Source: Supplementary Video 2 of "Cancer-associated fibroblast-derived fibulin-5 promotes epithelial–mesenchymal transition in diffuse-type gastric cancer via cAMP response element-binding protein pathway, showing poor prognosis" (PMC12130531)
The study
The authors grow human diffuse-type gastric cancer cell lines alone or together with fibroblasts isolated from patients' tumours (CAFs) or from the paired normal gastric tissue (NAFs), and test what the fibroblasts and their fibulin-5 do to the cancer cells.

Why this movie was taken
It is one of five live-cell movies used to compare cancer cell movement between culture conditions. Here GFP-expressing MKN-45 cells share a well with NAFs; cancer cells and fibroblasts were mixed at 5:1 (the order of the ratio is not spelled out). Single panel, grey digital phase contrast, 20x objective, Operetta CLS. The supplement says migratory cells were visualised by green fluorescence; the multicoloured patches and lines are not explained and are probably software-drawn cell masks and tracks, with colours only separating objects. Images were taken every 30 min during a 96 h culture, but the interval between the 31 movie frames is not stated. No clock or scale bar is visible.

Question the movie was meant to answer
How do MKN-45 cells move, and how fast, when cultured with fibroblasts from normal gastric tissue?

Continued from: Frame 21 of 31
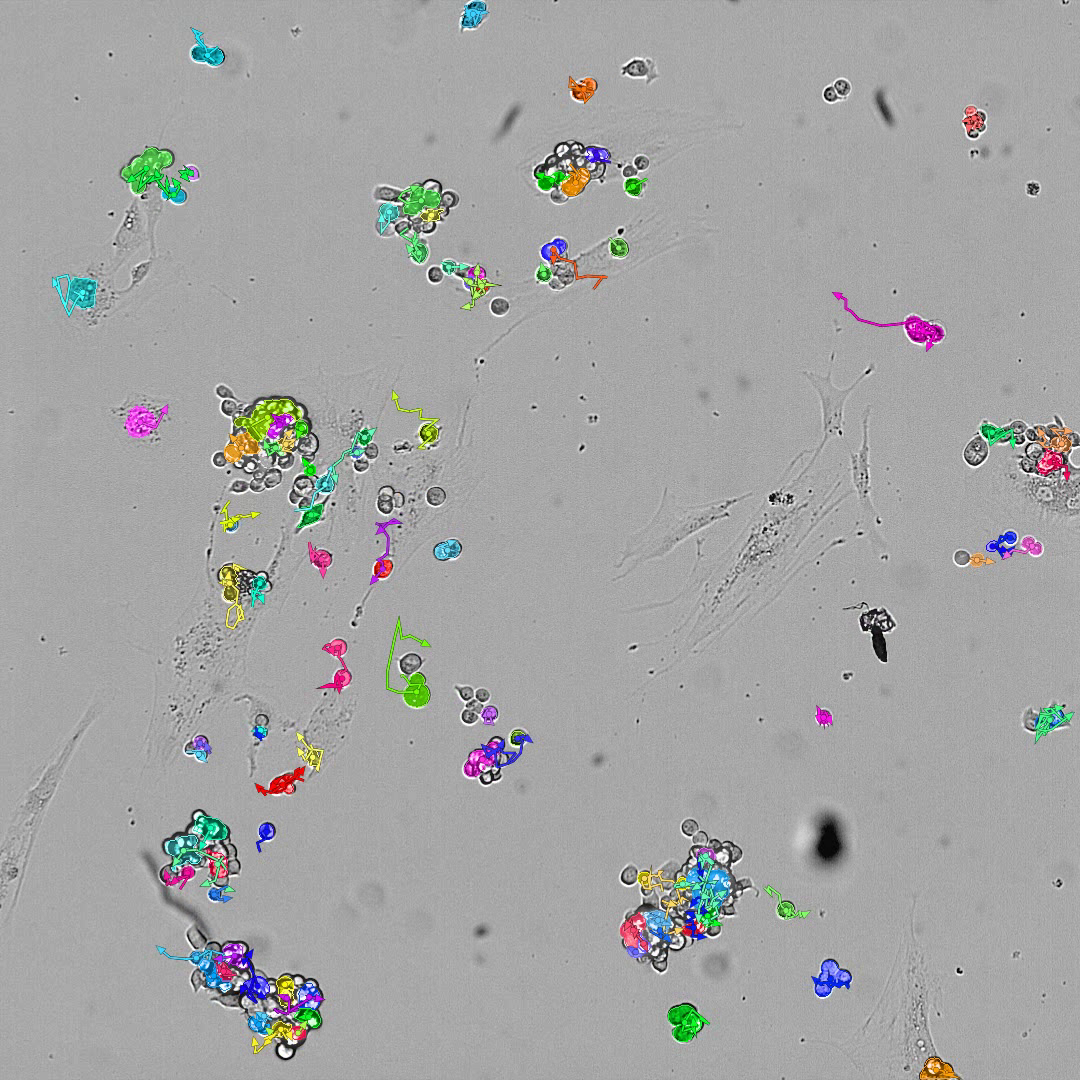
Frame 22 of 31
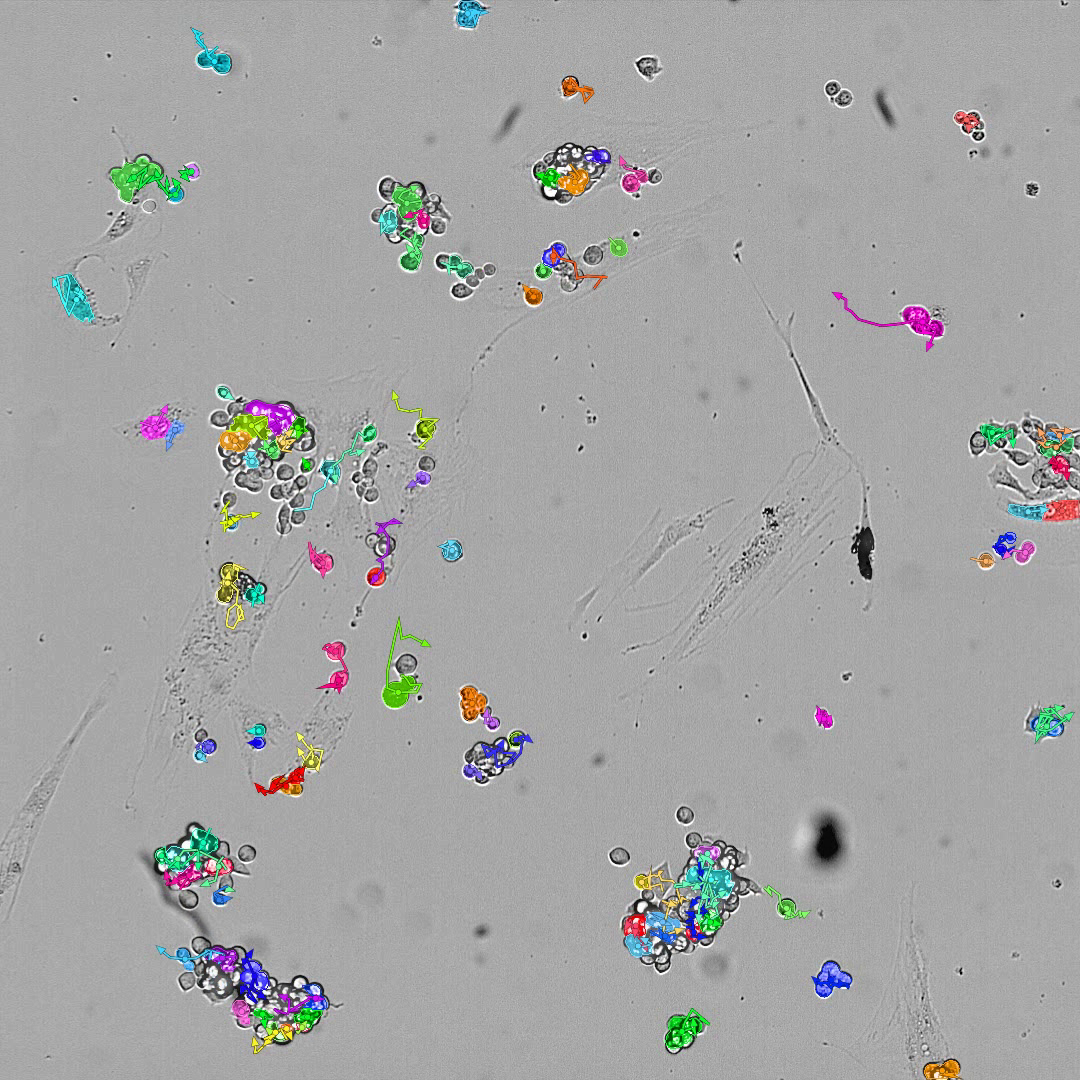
Two slim normal fibroblasts, the possible daughters from my last note, are repolarising in opposite directions. One has sent a long, thin process out across bare substrate; the other has stretched the opposite way into a strand ending beneath the black debris, where its body is now probably hidden, so the two bodies have begun to part. Moving apart fits post-mitotic daughters but does not prove it. The debris now lies along this lower cell and displaced toward the NAFs. Inert material cannot crawl, so the cell has probably gripped it and pulled it in by actomyosin contraction.

At the edge of the culture, the broad NAF beneath a cancer clump has become a narrow, bright-edged crescent, by contraction or pre-mitotic rounding. Its granular sheet showed two nuclei just before, so it may be binucleate or two closely apposed cells. Several MKN-45 cells beside it are now tapered or flattened, perhaps attaching where it withdrew. Its new masks add fibroblast signal to the tracked objects.

Away from visible NAFs, the small group of about five has compacted, consistent with cell–cell cohesion, while most isolated cells barely moved.

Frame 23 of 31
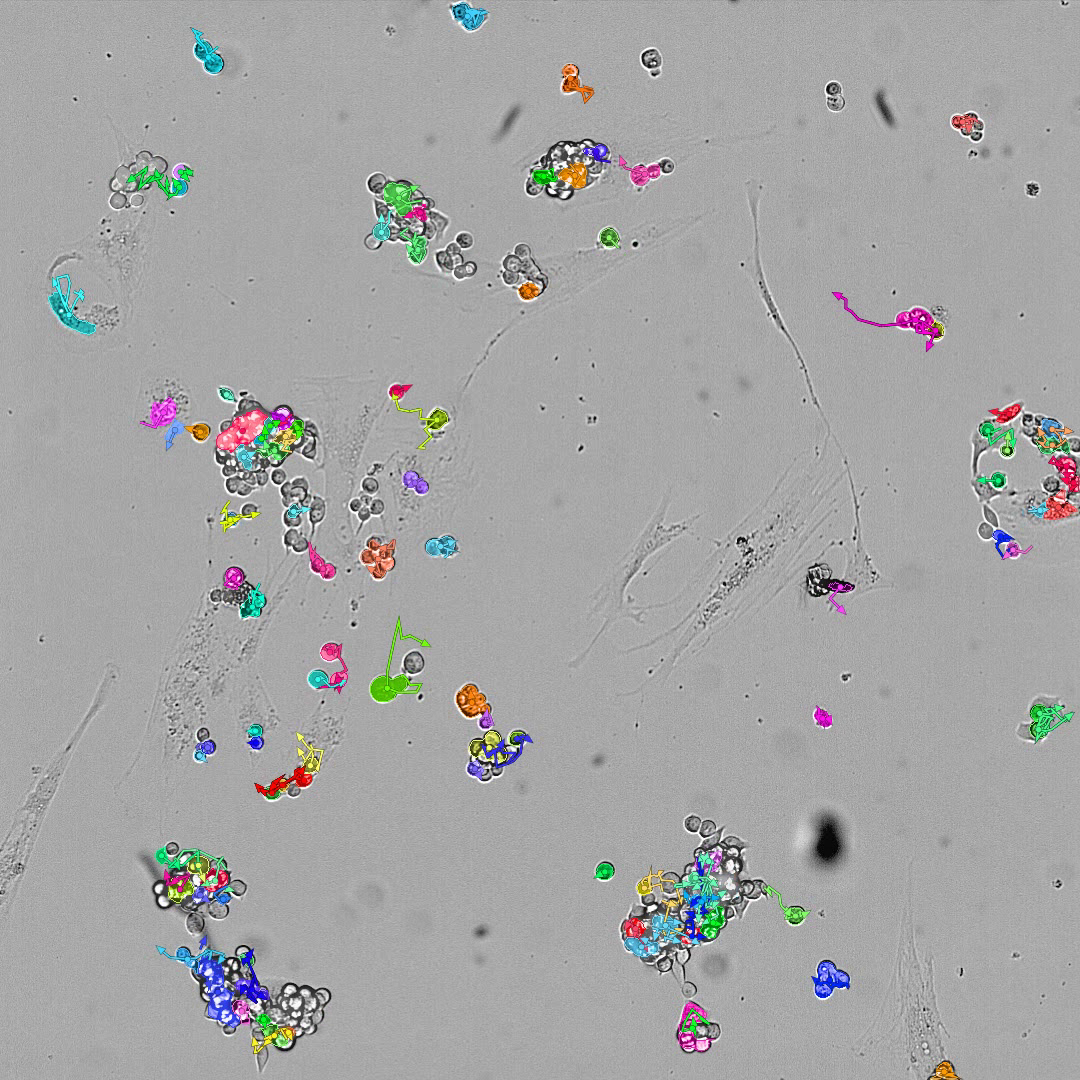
The two slim normal fibroblasts are now crawling apart. The upper one has moved its body along the process it sent out last frame; the tip has widened into a leading edge and a very long tail trails behind. Its presumed sister, at the other end of that thin strand, has a flat, triangular, granular body beside the black debris. The debris has turned and shifted with this cell toward the large NAF's flank, so the small fibroblast, rather than the large NAF, is probably the one pulling it.

At the culture's edge, the bright crescent is gone and a flat, granular NAF lies in its place, so the rounding was reversible. Because two nuclei were visible before, even two cells here would not prove division. The MKN-45 clump has opened into a ring along whose open side the NAF lies, probably pushed or pulled apart as it contracted and respread, though tapered cells suggest crawling too.

Cancer cells scattered along the tall NAF have gathered into one cluster, consistent with cohesion. A single MKN-45 cell has become a touching pair in place, so it probably divided. A single-file bridge now links the lower large clump to a small group.

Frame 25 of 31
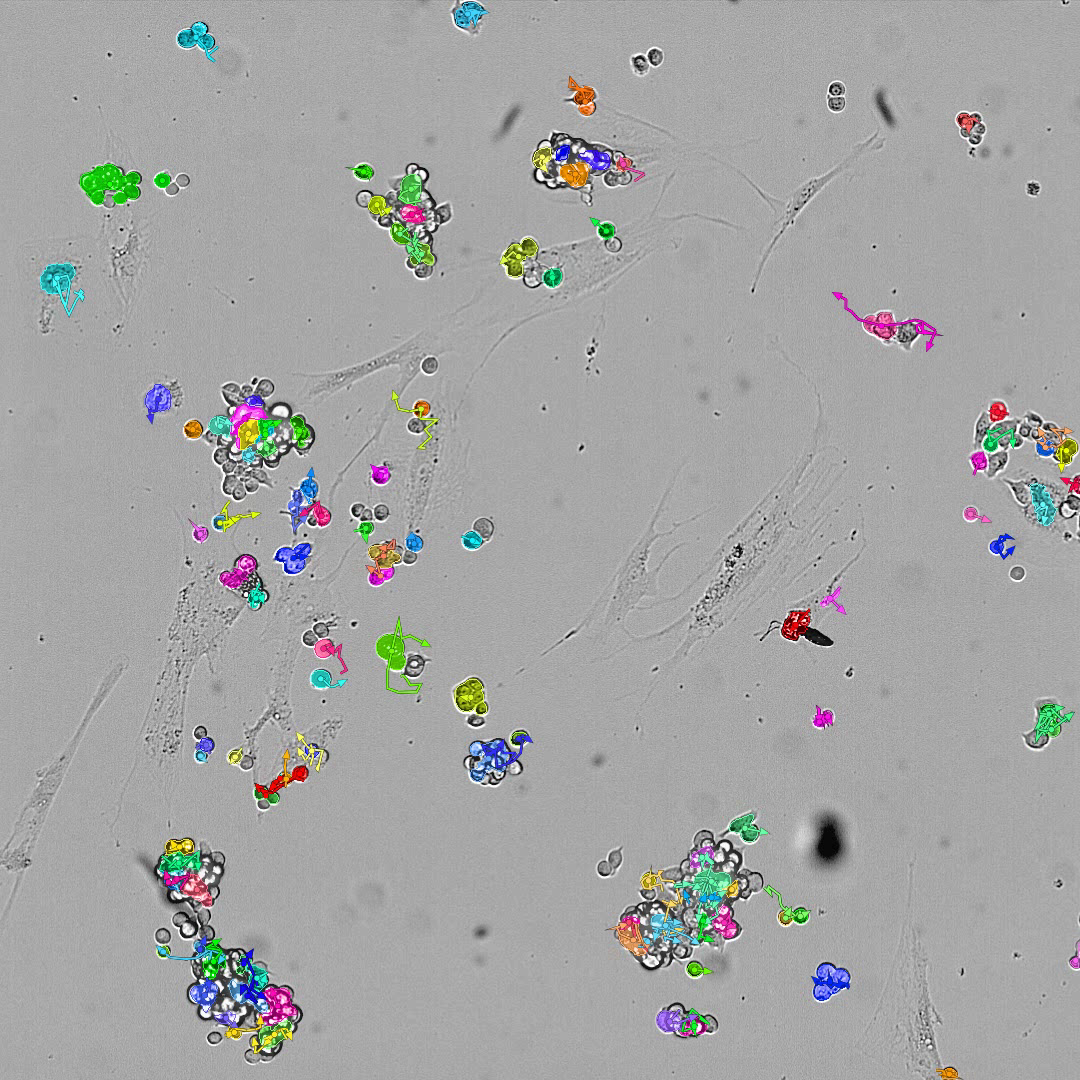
The departing slim normal fibroblast has released its rear. Its very long tail gave way first, leaving a short body beside the former leading tip; it then stretched along a new axis, one end close to processes of the NAFs under the uppermost clumps. Quick recoil then slower respreading fits tail adhesions failing under actomyosin tension. Its presumed sister slid along the large NAF's lower flank, losing its link to the upper cell, and the black debris travelled with it, so the small fibroblast is probably carrying it.

The NAF beside the large clump narrowed and pushed past it, yet the clump stayed put; below, strung-out MKN-45 cells gathered into two small groups. At the culture's edge the NAF compacted again and then began to spread, while the ring of cancer cells opened on one side.

Far from visible fibroblasts, a small MKN-45 group that had hardly moved for many frames has started to travel, with a flattened, tapered cell at its rear, so these cells can move together under their own power. Cohesion joined one group to an upper clump through a brief chain, but the bridge at the lower large clump has parted, so such links are reversible. A lone MKN-45 cell beside that clump became a touching pair nearly in place, probably by division.

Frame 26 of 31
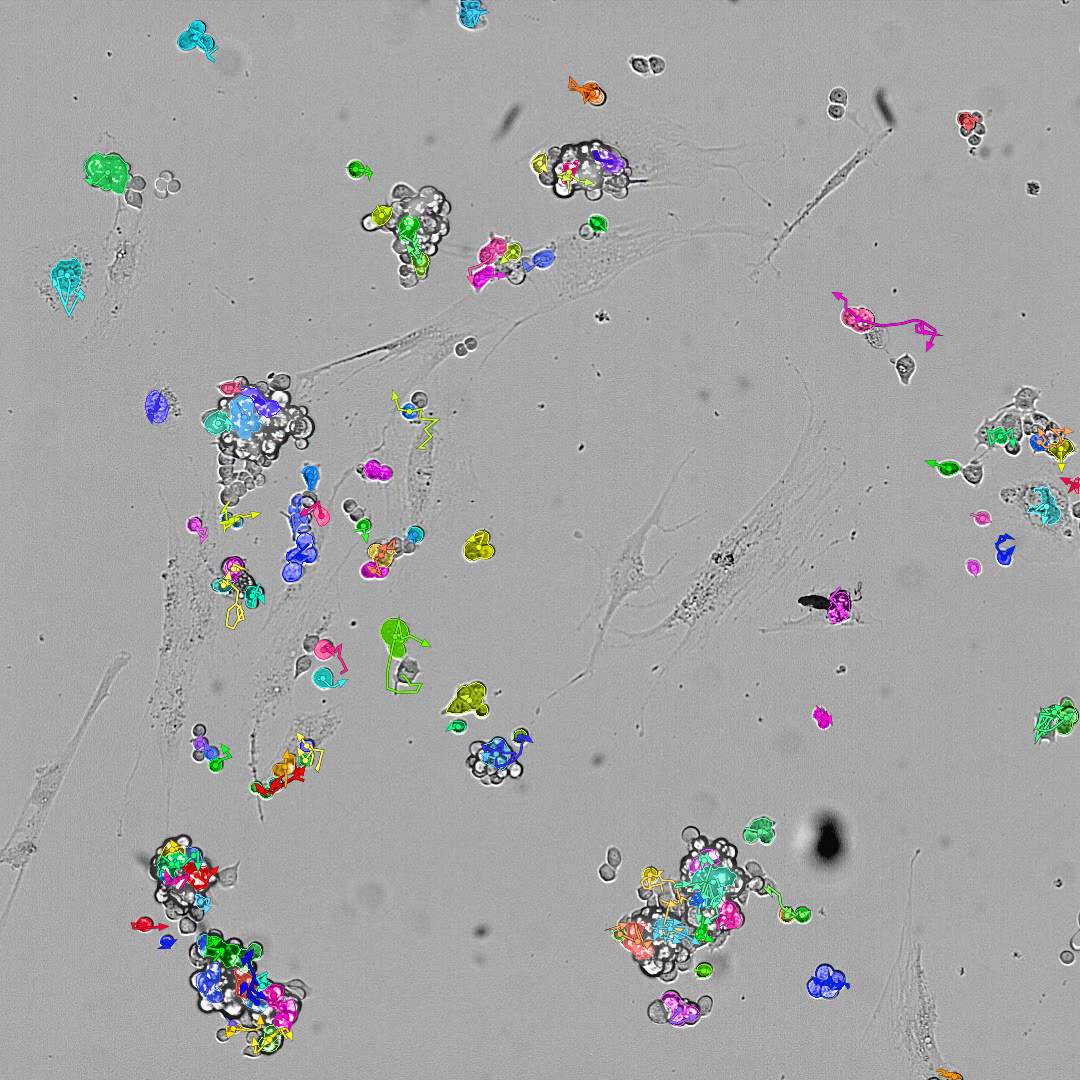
A small MKN-45 group is travelling across bare substrate while most other cells grow or rearrange in place. Far from visible fibroblasts it has moved another two cell diameters, and its rear has pulled apart: a tapered cell now points away, still joined by a thin strand through a pale, granular cell that may be dying, as expected when cells crawl off in opposite directions before their attachments give way. Two lone cells among the NAFs have become touching pairs near where they stood, probably by division, though a neighbour's arrival cannot be excluded. The two small groups below the large clump have merged into one column, and the clump above the tall NAF has rounded up, both consistent with cohesion.

The departing slim NAF has narrowed into a straight spindle, consistent with tension along its new axis, while the edge NAF has respread again. The black debris has swung round and moved outward with the small fibroblast, presumably the departing cell's sister, whose fine process lies across it. Since this direction leads away from the large NAF, the small cell, not the large one, is probably doing the pulling.

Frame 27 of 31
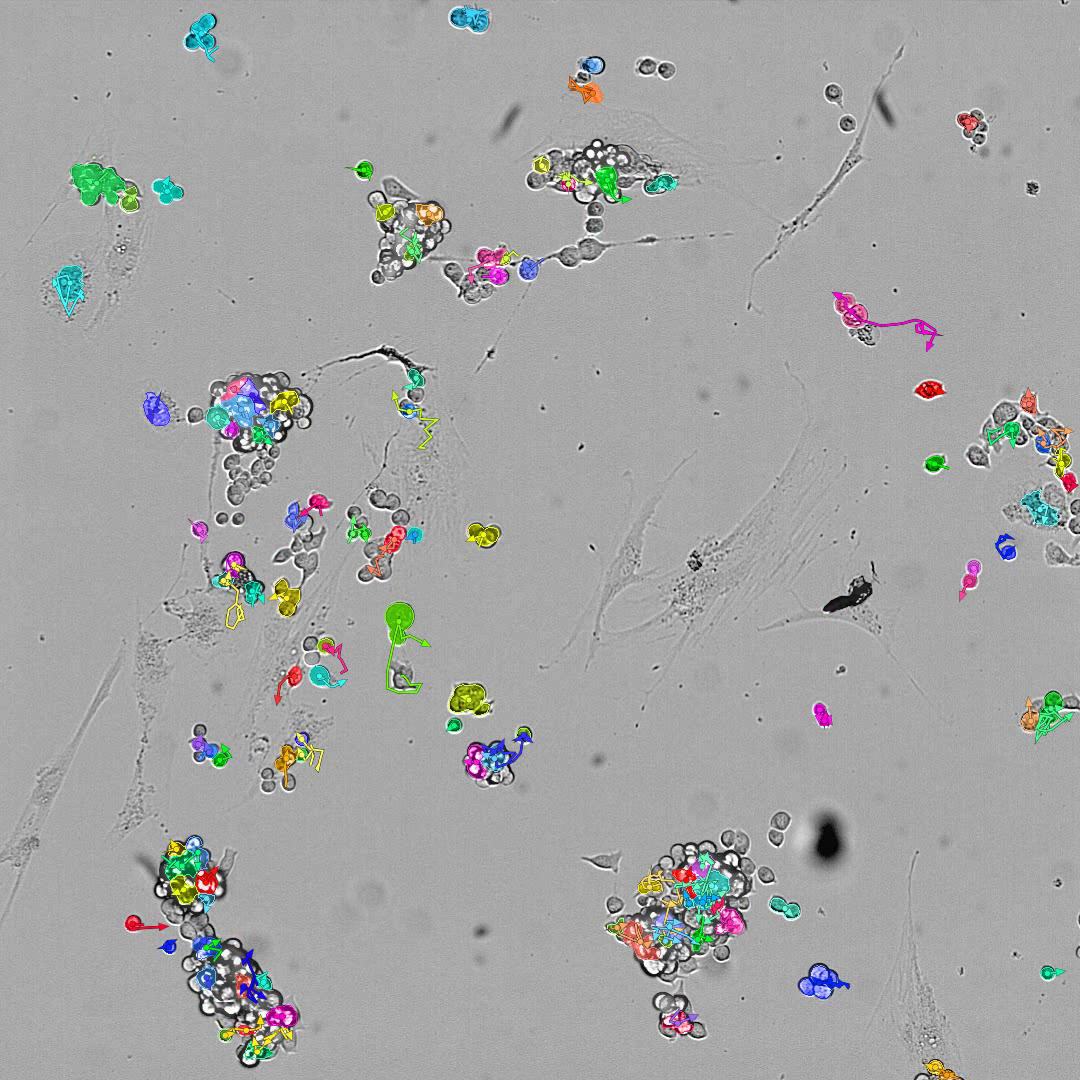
Normal fibroblasts are contracting sharply. The broad NAF beneath the uppermost clumps has lost its flat, granular sheet, leaving two smooth, compact bodies among MKN-45 cells with thin strands running outward. Actomyosin contraction with some adhesions still holding would leave such retraction fibres, and two bodies side by side would fit mitosis, though they could partly be cancer cells. A thick, dark cord lies where the NAF that had left the large clump was, so that cell has probably collapsed along its length. A pair near it is gone and a cell now sits at the cord's end, perhaps dragged there.

The departing slim NAF did the opposite, lengthening at both ends into a thin bipolar cell. Its presumed sister has spread again beneath the black debris, now plainly a flat, branched fibroblast with the debris on top.

The tapered MKN-45 cell that left the travelling group has lost its strand and crawled on alone. The column below the large clump did not hold: it has loosened into tapered, strung-out cells, while the lower large clump has rounded up. Cohesion and short-range crawling therefore still compete locally.

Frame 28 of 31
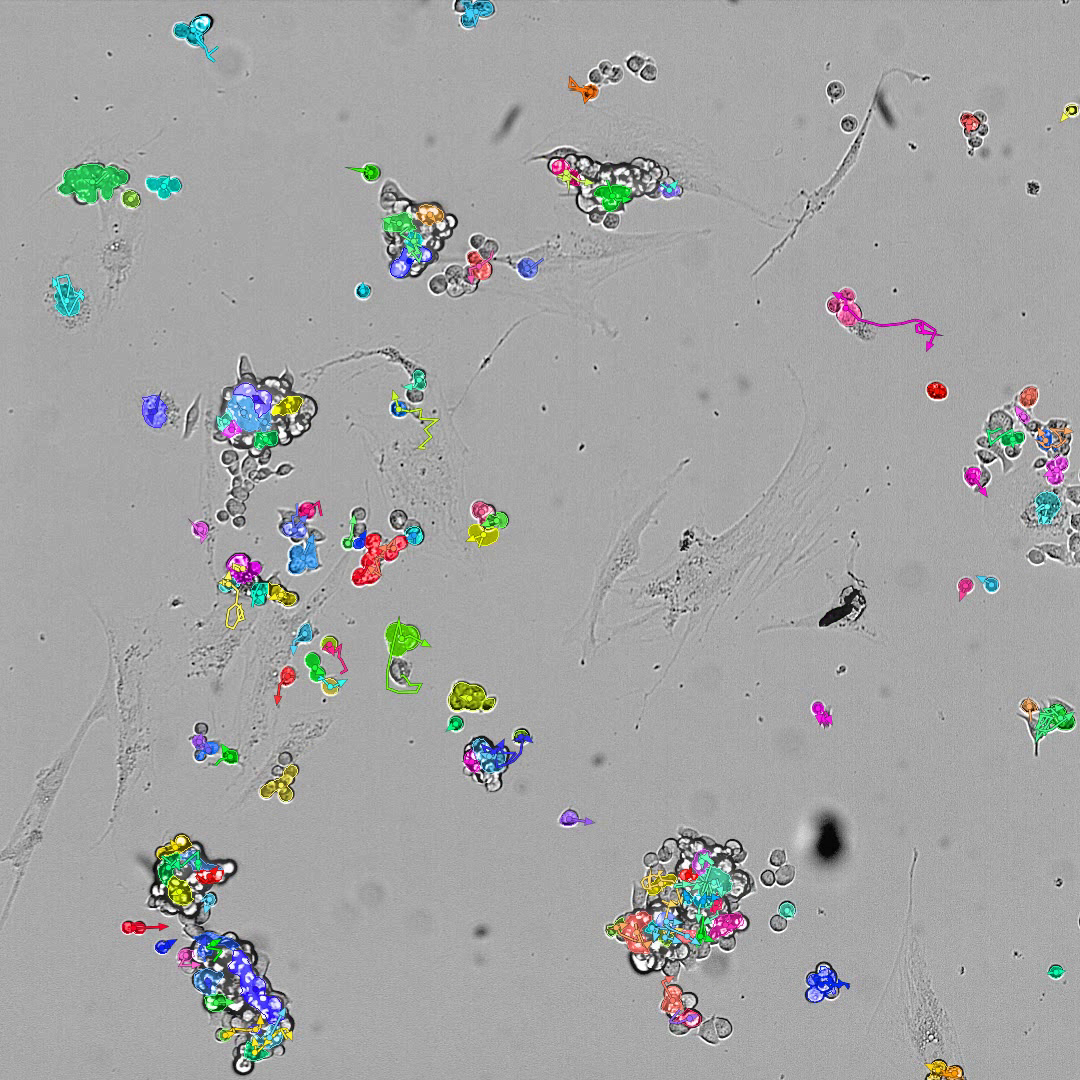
The normal fibroblasts between the uppermost clumps have respread, so last frame's contraction was reversible. Where two smooth, compact bodies sat on thin strands, at least one flat, granular NAF now reaches outward, and a second thin sheet beside it fans out with a long, fine tail. Two bodies side by side giving rise to two spreading cells fits mitosis, with retraction fibres guiding daughter respreading, though an overlapping neighbour could supply the second sheet. This makes my suggestion that those bodies were cancer cells less likely. The dark cord has thinned and turned granular but has not spread a sheet, so that NAF may be relaxing slowly or be injured.

Most MKN-45 cells stayed local. Pointed cells now protrude from the large clump's upper edge and a spindle has appeared beside it, probably testing adhesion. The strung-out cells below it have regathered. A pair near the mid-culture NAFs now forms a group of at least three, probably by division, while the small group under the lower large clump has drawn out into a chain that reaches up to the clump. The cell that crawled off alone has rounded up on bare substrate, so its attachment was again brief.

